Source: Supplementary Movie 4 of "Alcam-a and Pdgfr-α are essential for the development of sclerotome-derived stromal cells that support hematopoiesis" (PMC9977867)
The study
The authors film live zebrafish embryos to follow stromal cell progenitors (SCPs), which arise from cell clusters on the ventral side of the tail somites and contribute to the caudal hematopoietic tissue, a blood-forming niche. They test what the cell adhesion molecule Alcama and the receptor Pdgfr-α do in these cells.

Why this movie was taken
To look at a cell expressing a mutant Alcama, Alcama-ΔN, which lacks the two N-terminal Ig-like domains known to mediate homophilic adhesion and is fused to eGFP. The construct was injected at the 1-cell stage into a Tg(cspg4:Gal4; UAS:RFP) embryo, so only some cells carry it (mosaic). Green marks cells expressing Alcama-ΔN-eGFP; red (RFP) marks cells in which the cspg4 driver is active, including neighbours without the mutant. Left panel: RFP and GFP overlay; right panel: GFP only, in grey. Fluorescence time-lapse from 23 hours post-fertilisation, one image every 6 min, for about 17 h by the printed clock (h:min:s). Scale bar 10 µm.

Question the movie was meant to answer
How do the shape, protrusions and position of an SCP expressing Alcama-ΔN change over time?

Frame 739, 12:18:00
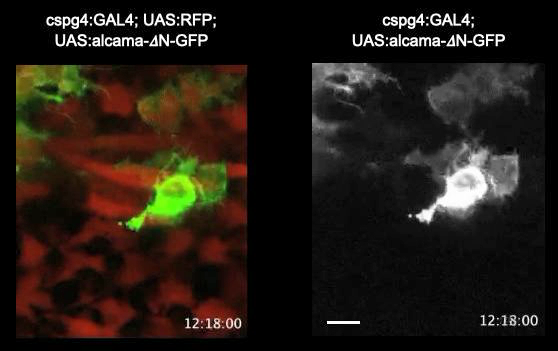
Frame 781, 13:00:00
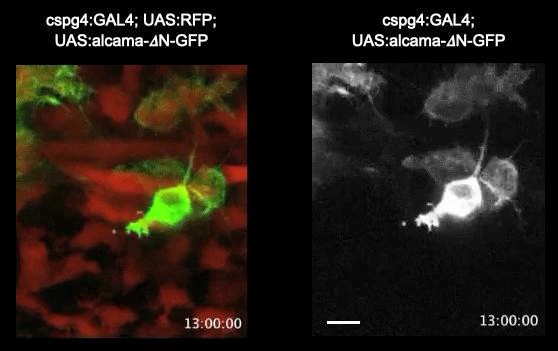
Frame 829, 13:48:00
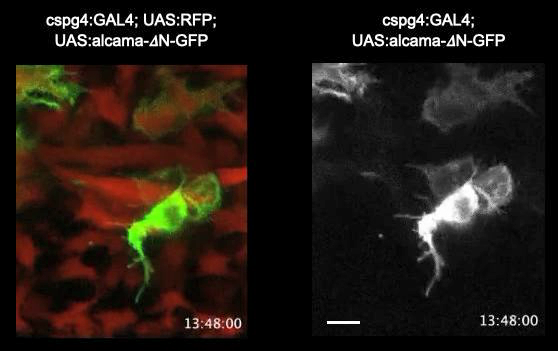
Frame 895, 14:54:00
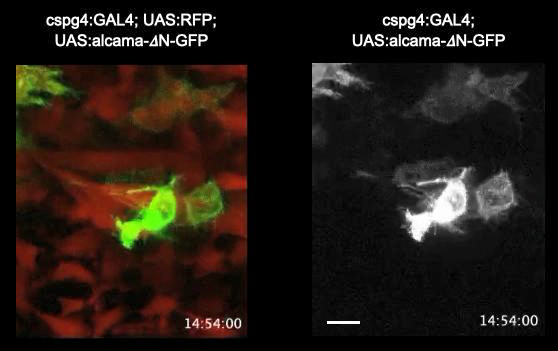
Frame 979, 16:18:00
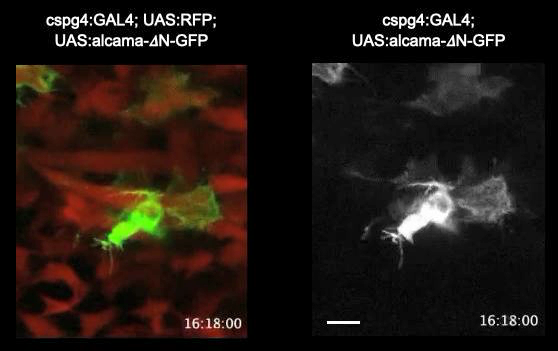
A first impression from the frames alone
A bright process clasps the neighbour, and a bright rim stays on its face when a gap opens. Seen: a bright streak lies across this border at 12:30-13:00. By 14:00-14:24 a curved process from the bright cell's dorsal end follows the neighbour's facing edge. At 14:54 a dark gap separates the bodies, but a brighter strip remains on the neighbour's side. Inference: the bright cell may grip its neighbour with a local contact that survives separation, transfer membrane to it, or simply leave a thin process out of focus. A tight local hold would be notable because the construct lacks the homophilic domains.

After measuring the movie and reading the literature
Mutant cell's process clings to departing neighbour
In one fish embryo, a bright stromal cell carrying a shortened adhesion protein lays a thin process along a dimmer neighbour for about two hours; the process stays with the neighbour as the cell backs away, then disappears and leaves no lasting bright mark.

Depth, ownership of the arc and the adhesion molecule cannot be tested in this flat two-colour movie, and there is one event in one pair of cells. Within those limits, the first half of the reader's observation stands and the second half holds only for minutes.

A bright stromal progenitor carrying Alcama-ΔN sits against a dimmer mutant neighbour. From about 12:36 an arc runs from near the bright cell's dorsal apex along the neighbour's facing side, in both panels. At 12:48-13:00 it is a straight bar with a hooked end, more like a process than a border. It is brighter than the neighbour's far edge at 22 of 22 time points, 174 grey on average against 129.

Between 13:30 and 14:36 the bright body withdraws 15 px (4.5 µm), the arc moves 4 px and the neighbour 1 px. Its steps follow the neighbour (r=0.73, n=11, p=0.012), not the bright cell. Earlier the arc slid 12 px, and over the whole window its spread relative to either cell is equal, so the evidence for a hold rests on the later phase.

A strict trace joins the arc to the bright cell at 7 of 18 time points up to 14:30 and 1 of 12 afterwards. That fits a link that breaks, but does not prove an unbroken one before. At 14:36 the strip is still bright with a dark break at its top. Then the excess goes: 181, 156, 129 at successive images. At 14:54, the reader's frame, the rim is 147 and the far edge 143. The neighbour does not brighten. The late rim is most simply the neighbour's own edge; lasting membrane transfer has no support, though a small patch that spread would escape notice.

My best account is a process stuck along its side to the neighbour until the cells part (about 55%). The main rival is a contact-enriched border that fades on separation (about 27%), helped by similar crescents in the ΔPDZ movie. Overlap without contact remains possible.

The paper calls ΔN cells disconnected from their neighbours; Fig. 2E-c shows this pair after release, without comment. It already reports that alcama morphant progenitors touch only through the tip of a long protrusion. What is left as new is a side-on hold followed to release, seen once and not testable in the two other movies opened. It does not show that Alcama-ΔN itself adheres, as other adhesion proteins presumably remain.

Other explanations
1. Contact-enriched border of the neighbour, or of both membranes pressed together, losing enrichment on separation: about 27%. For: arc sits on and moves with the neighbour; GFP enrichment at contacts is reported for other constructs; ΔPDZ crescents look alike; trace to the bright cell is incomplete. Against: hooked straight form at 12:48-13:00 and visible line to the apex; the excess lasts although a gap of several px is open between arc and body.
2. Process in another plane, overlapping in projection: about 11%. For: no z data; this cell extends many long processes. Against: follows the neighbour while the bright body withdraws.
3. Membrane left on or transferred to the neighbour: about 5%. For: bright strip without traced join at 14:36. Against: no excess from 14:48; neighbour mean 119 at 14:36, then 113, 111, 114, 107, no rise. A small patch that spread would not be detected.
4. Display or splice artefact: below 2%. Both panels, over 20 independent images, stable background of 10-12 grey. Saturation limits the bright body's outline.

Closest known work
PMC9977867 (opened; Fig. 1E-F) is nearest: in alcama morphants adhesion between migrating progenitors is 'reduced to a very small surface at the tip of an elongated cell protrusion'. Same: contact kept through a protrusion when Alcama function is reduced. Left as new: contact along the side of a process, in a ΔN mosaic pair, followed over about 2 h to release, n=1.
PMC7862658 (opened at passages): Drosophila myotubes form filopodia at N-cadherin-rich cell-cell contacts. Same: contact filopodia between like migrating cells. Differs: tissue, species, no such clasp and release in the passages read.
PMC6997949 (opened at passages): review of cytonemes, nanotubes and intercellular bridges in embryos. Same: thin links between separating cells. Differs: class and length.
PMC12425304 (opened at passages): sclerotome-derived zebrafish fibroblasts; contact inhibition raised as a possibility only.
PMC5816644 (opened at passages): ALCAM isoforms change adhesion; no such processes in the passages read.
PMC11031382 (search abstract only): nanoprotrusions deposit membrane patches on T cells; bears only on the transfer rival.

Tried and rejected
Lasting bright rim: rejected; it matches the neighbour's other edges from 14:48.
Neighbour gaining brightness: none seen, but weak for a small patch.
Red channel to assign the arc: uninformative, since red cells lie beneath and green structures show in it.
Haze as the cause: 41-61 grey at 8-11 px for most of the clasp, far below the arc.
Protrusion lifetimes: sector counts (median 12, maximum 216 min) merge successive processes, so 2 h is not called exceptional.
Free minimum-cost routes: some short-cut the gap. Strict ridge trace: 7 of 18 before and 1 of 12 after; it wanders onto other edges and so is supportive, not decisive.
Frame of reference by spread: no preference over the whole window.

